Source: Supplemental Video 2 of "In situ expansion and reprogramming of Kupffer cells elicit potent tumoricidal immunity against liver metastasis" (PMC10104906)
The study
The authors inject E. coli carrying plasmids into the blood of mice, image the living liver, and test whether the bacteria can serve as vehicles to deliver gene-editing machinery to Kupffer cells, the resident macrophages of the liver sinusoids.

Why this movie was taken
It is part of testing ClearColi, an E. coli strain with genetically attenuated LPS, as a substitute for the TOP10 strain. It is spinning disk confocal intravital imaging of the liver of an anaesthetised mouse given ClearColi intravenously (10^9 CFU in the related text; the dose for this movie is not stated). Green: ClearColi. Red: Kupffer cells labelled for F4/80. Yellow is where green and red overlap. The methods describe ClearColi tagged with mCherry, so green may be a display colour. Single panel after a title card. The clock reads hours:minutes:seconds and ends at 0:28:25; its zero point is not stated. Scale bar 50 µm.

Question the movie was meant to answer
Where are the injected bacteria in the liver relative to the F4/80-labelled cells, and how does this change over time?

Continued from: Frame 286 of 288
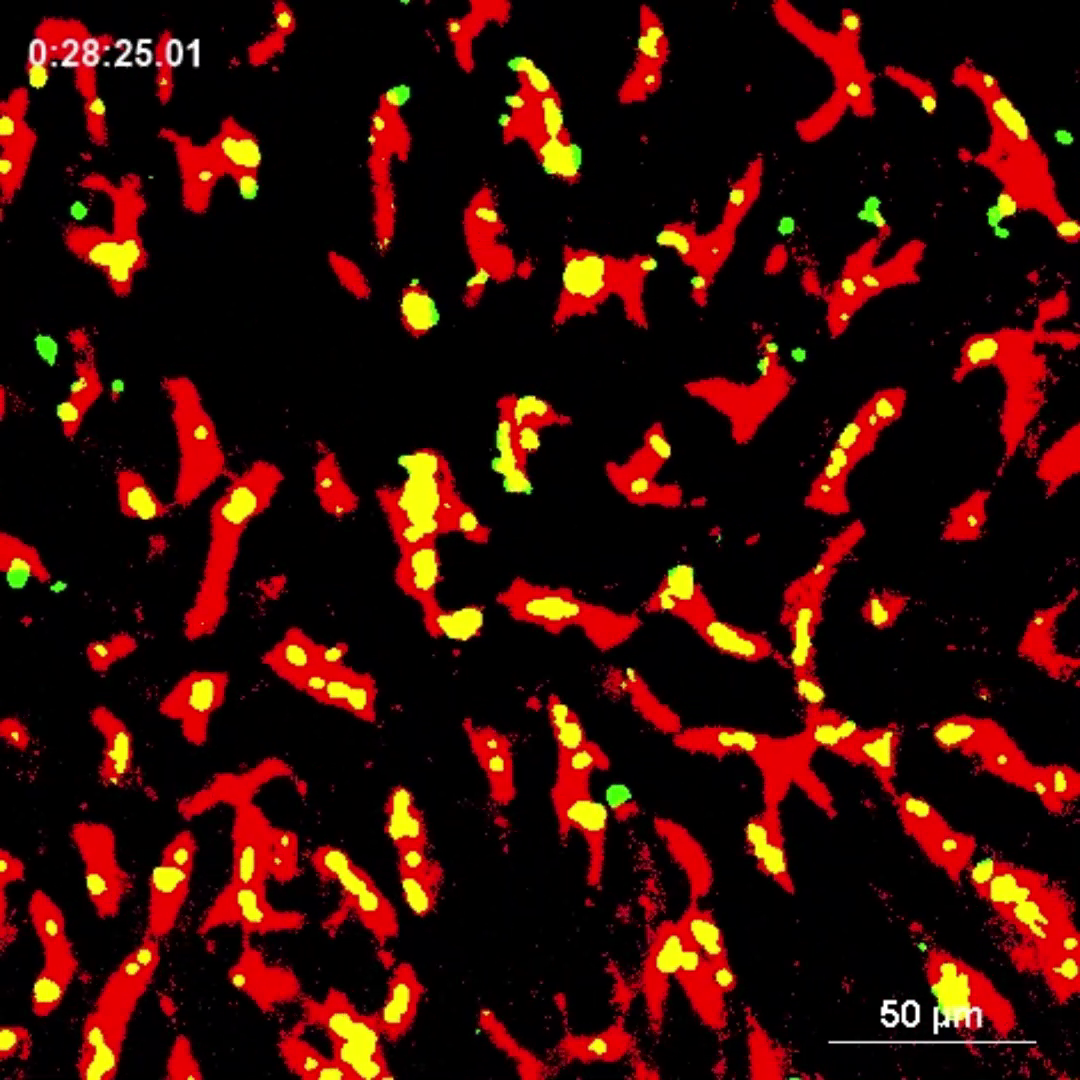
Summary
Kupffer cells sit inside liver sinusoids, where they filter bacteria from the blood. In this mouse they hold no detectable ClearColi up to 54 s. A few bacteria arrive by 1:22, and the main burst comes by 1:52, when about 70% of well-separated F4/80-positive cells carry some; more than 80% do by 2:54. Bacteria then keep their places on the same cells, which indicates firm arrest. Loading slows after the burst but continues to a peak near 9 to 10 min, mostly on cells already loaded, probably as supply falls.

From about 7 min, several deposits that fringed macrophages come to overlap F4/80; one also moves inward by nearly 2 µm. Separate deposits also become compact: those along one tip of the star-shaped cell are distinct at 11:37 and nearly continuous by 24:11. Membrane advance and engulfment would explain this, although focus changes could contribute. Most cells keep bacteria to 28:25, but bacterial area ends about a fifth below its peak, against about a tenth for F4/80, and one deposit detaches from a macrophage process. Compaction, bleaching, focus and breakdown could all contribute to the fall. A minority of bacteria stay outside F4/80, and one clump moves. Capture therefore does not require normal LPS, but receptors, killing and cargo delivery are not shown.

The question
The movie answers the question clearly for location and timing in this field. Injected ClearColi go mainly to F4/80-positive cells: none at clock zero (frame 155), then overlap with most cells by 1:52, in the frames leading to 191. Most of the same cells retain bacteria in frames 191, 214, 268 and 286. Some bacteria lie beside or away from Kupffer cells throughout, and several at cell edges gain overlap between frames 191 and 268.

It only partly answers whether overlap means uptake. F4/80 labels the surface, the display is thresholded, and no depth series is shown. The paper's TOP10 movie at 10^9 CFU shows a similar course, with loading over about 4 min and rising F4/80 overlap, but one field of each and an unstated dose here do not make a matched comparison or measure whole-liver clearance.

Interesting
1. Neighbouring Kupffer cells load very unequally. A forked cell in the upper right keeps an almost empty body to 28:25, despite bacteria near its upper end, while others carry large clusters. Local flow or receptor level may differ. I am confident of the pattern, not the cause. Imaging plasma flow and CRIg, then blocking CRIg, would test both.

2. One uncovered clump at the left edge travels about 13 µm in the last three minutes, roughly 4 µm/min, probably inside a crawling neutrophil or monocyte. I am confident it moves and moderately confident of a carrier. Ly6G and CX3CR1 or CCR2 labels would identify it, and would show whether the vehicle reaches unintended cells.

3. Deposits become rounder and merge; irregular bacteria on one upper-central macrophage form a compact mass between 22:20 and 24:11. Phagosomes may gather or fuse, but clumping at the surface or focus change could look similar. My confidence is moderate. A pH-sensitive bacterial label, LAMP1 staining and z-stacks would separate these.

